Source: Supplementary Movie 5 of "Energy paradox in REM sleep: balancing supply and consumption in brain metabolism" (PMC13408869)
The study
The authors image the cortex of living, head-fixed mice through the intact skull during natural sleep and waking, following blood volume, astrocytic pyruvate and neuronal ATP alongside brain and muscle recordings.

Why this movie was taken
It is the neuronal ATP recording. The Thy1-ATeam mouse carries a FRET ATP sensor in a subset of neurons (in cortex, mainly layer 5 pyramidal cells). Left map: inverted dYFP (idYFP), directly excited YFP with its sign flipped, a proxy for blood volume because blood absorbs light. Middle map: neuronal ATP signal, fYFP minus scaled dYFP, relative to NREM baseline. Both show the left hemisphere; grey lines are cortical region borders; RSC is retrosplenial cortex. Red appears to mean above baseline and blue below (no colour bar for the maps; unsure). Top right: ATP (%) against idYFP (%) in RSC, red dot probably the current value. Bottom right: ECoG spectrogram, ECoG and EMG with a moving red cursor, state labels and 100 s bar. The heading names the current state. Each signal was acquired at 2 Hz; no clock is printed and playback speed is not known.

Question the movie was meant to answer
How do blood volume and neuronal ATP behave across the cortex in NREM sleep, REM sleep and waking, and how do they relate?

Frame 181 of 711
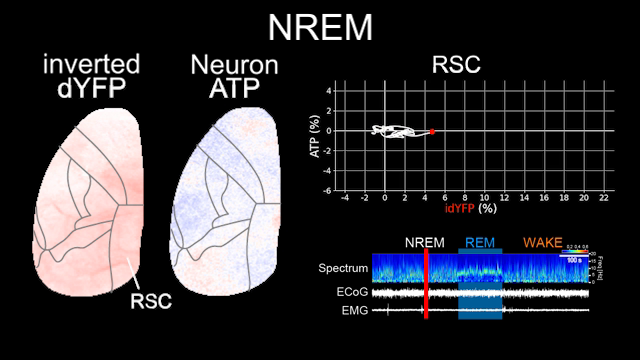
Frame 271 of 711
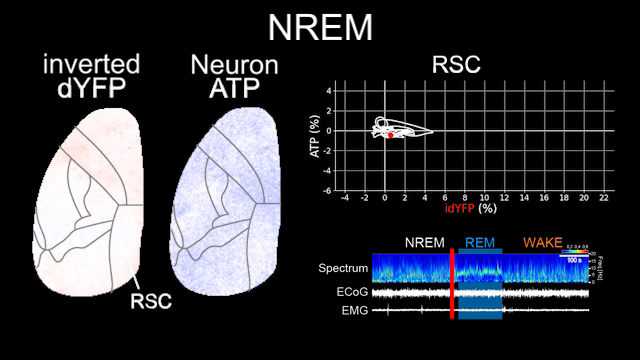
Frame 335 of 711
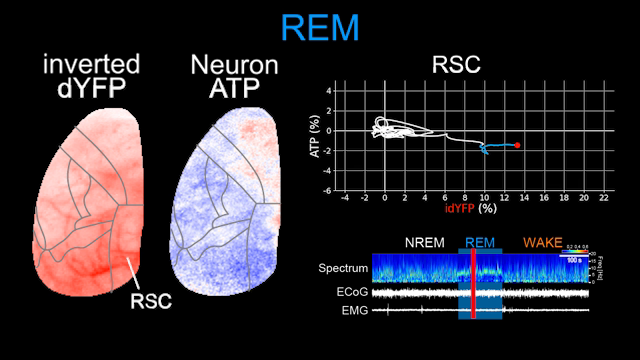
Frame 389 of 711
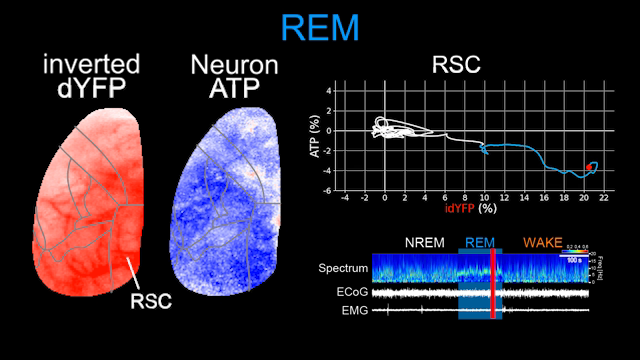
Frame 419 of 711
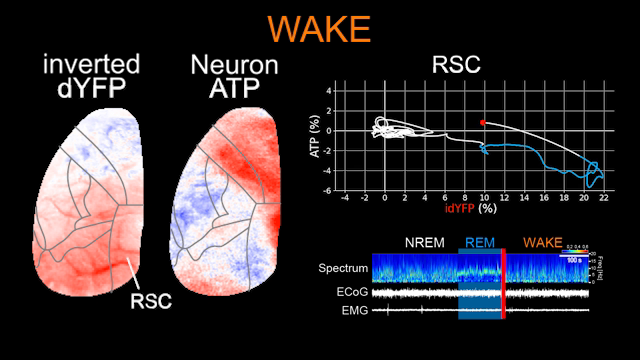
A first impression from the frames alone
Vessels fill before scored REM, and the ATP decline starts only partway through the filling. Seen: while the state is still scored NREM, RSC blood volume climbs from about +0.5% past +6% with ATP almost flat (about -0.3% at frame 285). ATP then falls to about -1.4% as blood nears +10%. The delay argues against both a vascular response to falling neuronal ATP and a fixed absorption error. Inference: a neuromodulatory change, such as noradrenaline withdrawal, may relax vessels before neurons enter the REM metabolic regime. The order relative to the theta step is unresolved.

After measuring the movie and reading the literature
Blood fills cortex before REM; ATP falls later
In this one sleep episode, blood volume in the back of the mouse cortex rises about 20 seconds before the REM label appears and the neuronal ATP signal falls about 10 seconds after the blood rise, an order the source paper already reports across 14 episodes.

What could not be tested comes first: no movie measures noradrenaline or any other modulator, the raw channels are not available to refit the blood correction, and only one ATP episode exists on film. The single-episode delay also falls just short of the usual 5% level against a proportional null with realistic noise (5.5% and 5.7%; flatness 2.2%).

What is seen: as this mouse leaves NREM sleep, blood fills its retrosplenial cortex from 0.5% at frame 271 to 6.1% at 285 while ATP stays near -0.4%. Blood leaves its NREM range at 283, ATP at 291, and the REM heading appears at 301. Across the hemisphere, blood leads in 34 of 34 patches where both signals cross; the other 24 of 58, mostly frontal, fill without an ATP fall by frame 335. Those patches share one event, so they show extent, not replication.

Replication comes from the paper. Fig. 7d shows blood before ATP in 14 episodes from 3 mice, and Fig. 8h draws this very loop. Fig. 3 gives the posterior-first blood rise and Supp. Fig. 7 the larger posterior ATP fall. The noradrenaline idea is in the Discussion, stated as unmeasured. Movie 4 shows the same order for pyruvate in retrosplenial cortex, but its patches split 16 to 11 with 4 ties at 2 SD.

The reader's reasoning needs correction. Delay alone does not exclude an absorption error: the correction is a line fitted on NREM, covering blood up to only 4.7% here, and ATP bends just beyond it. Scale shifts of -0.1 or -0.2 remove much of the flatness, at the cost of a poorer NREM fit. What does argue against a fixed error is that ATP moves while blood is steady near 10% and differs by 2.7 points at equal blood on waking, and nitroprusside shifts it the other way. The paper's onset thresholds also favour an early blood onset.

Two cautions. ATP begins before the REM heading in 31 of 34 patches, and about half of the ATP onsets in Fig. 7d do too, so 'only after REM onset' is true on average only. And the cursor in this movie runs about 29% faster in REM than outside it, while Fig. 8e,f place the blood rise at REM onset; the lead over scored REM is uncertain by roughly 20 s.

Verdict: the order is real in this episode and already published; the mechanism is untested.

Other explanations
1. Correction or absorption error makes ATP look flat and then fall: about 20% as main cause of the bend. For: departure at idYFP of about 6.2%, just past the fitted maximum of 4.7%; flatness disappears with scale shifts, though these worsen the NREM slope from -0.07 to -0.17 or -0.27. Against: with blood held at 9.5-10.3% (frames 299-321) ATP moves from -1.33 to -2.34 and back to -1.99; it then recovers to about -1.4 while blood climbs to 13.3%; at 10% blood ATP is -1.9 in REM and +0.8 on waking, a gap insensitive to scaling; nitroprusside dilation shifts the signal the opposite way. The delay alone does not exclude this rival; the reader was wrong there.
2. Vessels respond to falling neuronal ATP: about 5%. Blood moves first in 34 of 34 patches; an ATP fall below noise (SD 0.39 in RSC) cannot be excluded.
3. Noradrenaline withdrawal relaxes vessels: untested here; proposed and stated as unmeasured by the authors.
4. Ordinary coupling to rising theta: likely contributor. The paper finds theta leading blood by 4-5 s in NREM and no onset difference before REM. Theta could not be read from the movie.
5. REM label late in the movie: affects only 'before scored REM'.

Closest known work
PMC13408869 (source, opened) is nearest: same finding, same kind of recording, 14 episodes with statistics; nothing substantive is left as new.
PMC7477120 (opened): Thy1-ATeam mice, ATP falls and blood flow rises at NREM-to-REM transitions in 4-s epochs; the passages read do not separate a blood-first phase.
PMC9941497 (opened in part): arteriole dilation in REM, intermediate state scored; no ATP.
PMC7758068 (opened in part): large blood-volume rises in NREM and REM; no ATP.
PMC6299136 (abstract only): hippocampal fast gamma precedes brain-wide hyperaemia during REM.

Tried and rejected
A single linear time axis (1.054 s per frame) was dropped once the cursor proved to run faster in REM. Theta and delta read from the spectrogram were contaminated by the blue overlay and not used. Broken-stick onsets (blood 269, ATP 285) agree but have autocorrelated residuals. Movie 4 at 2 SD gave a split result (16 blood first, 11 pyruvate first, 4 tied) and is reported as evidence against a firm repeat. Fig. 7d and Fig. 8e,f were read by eye.

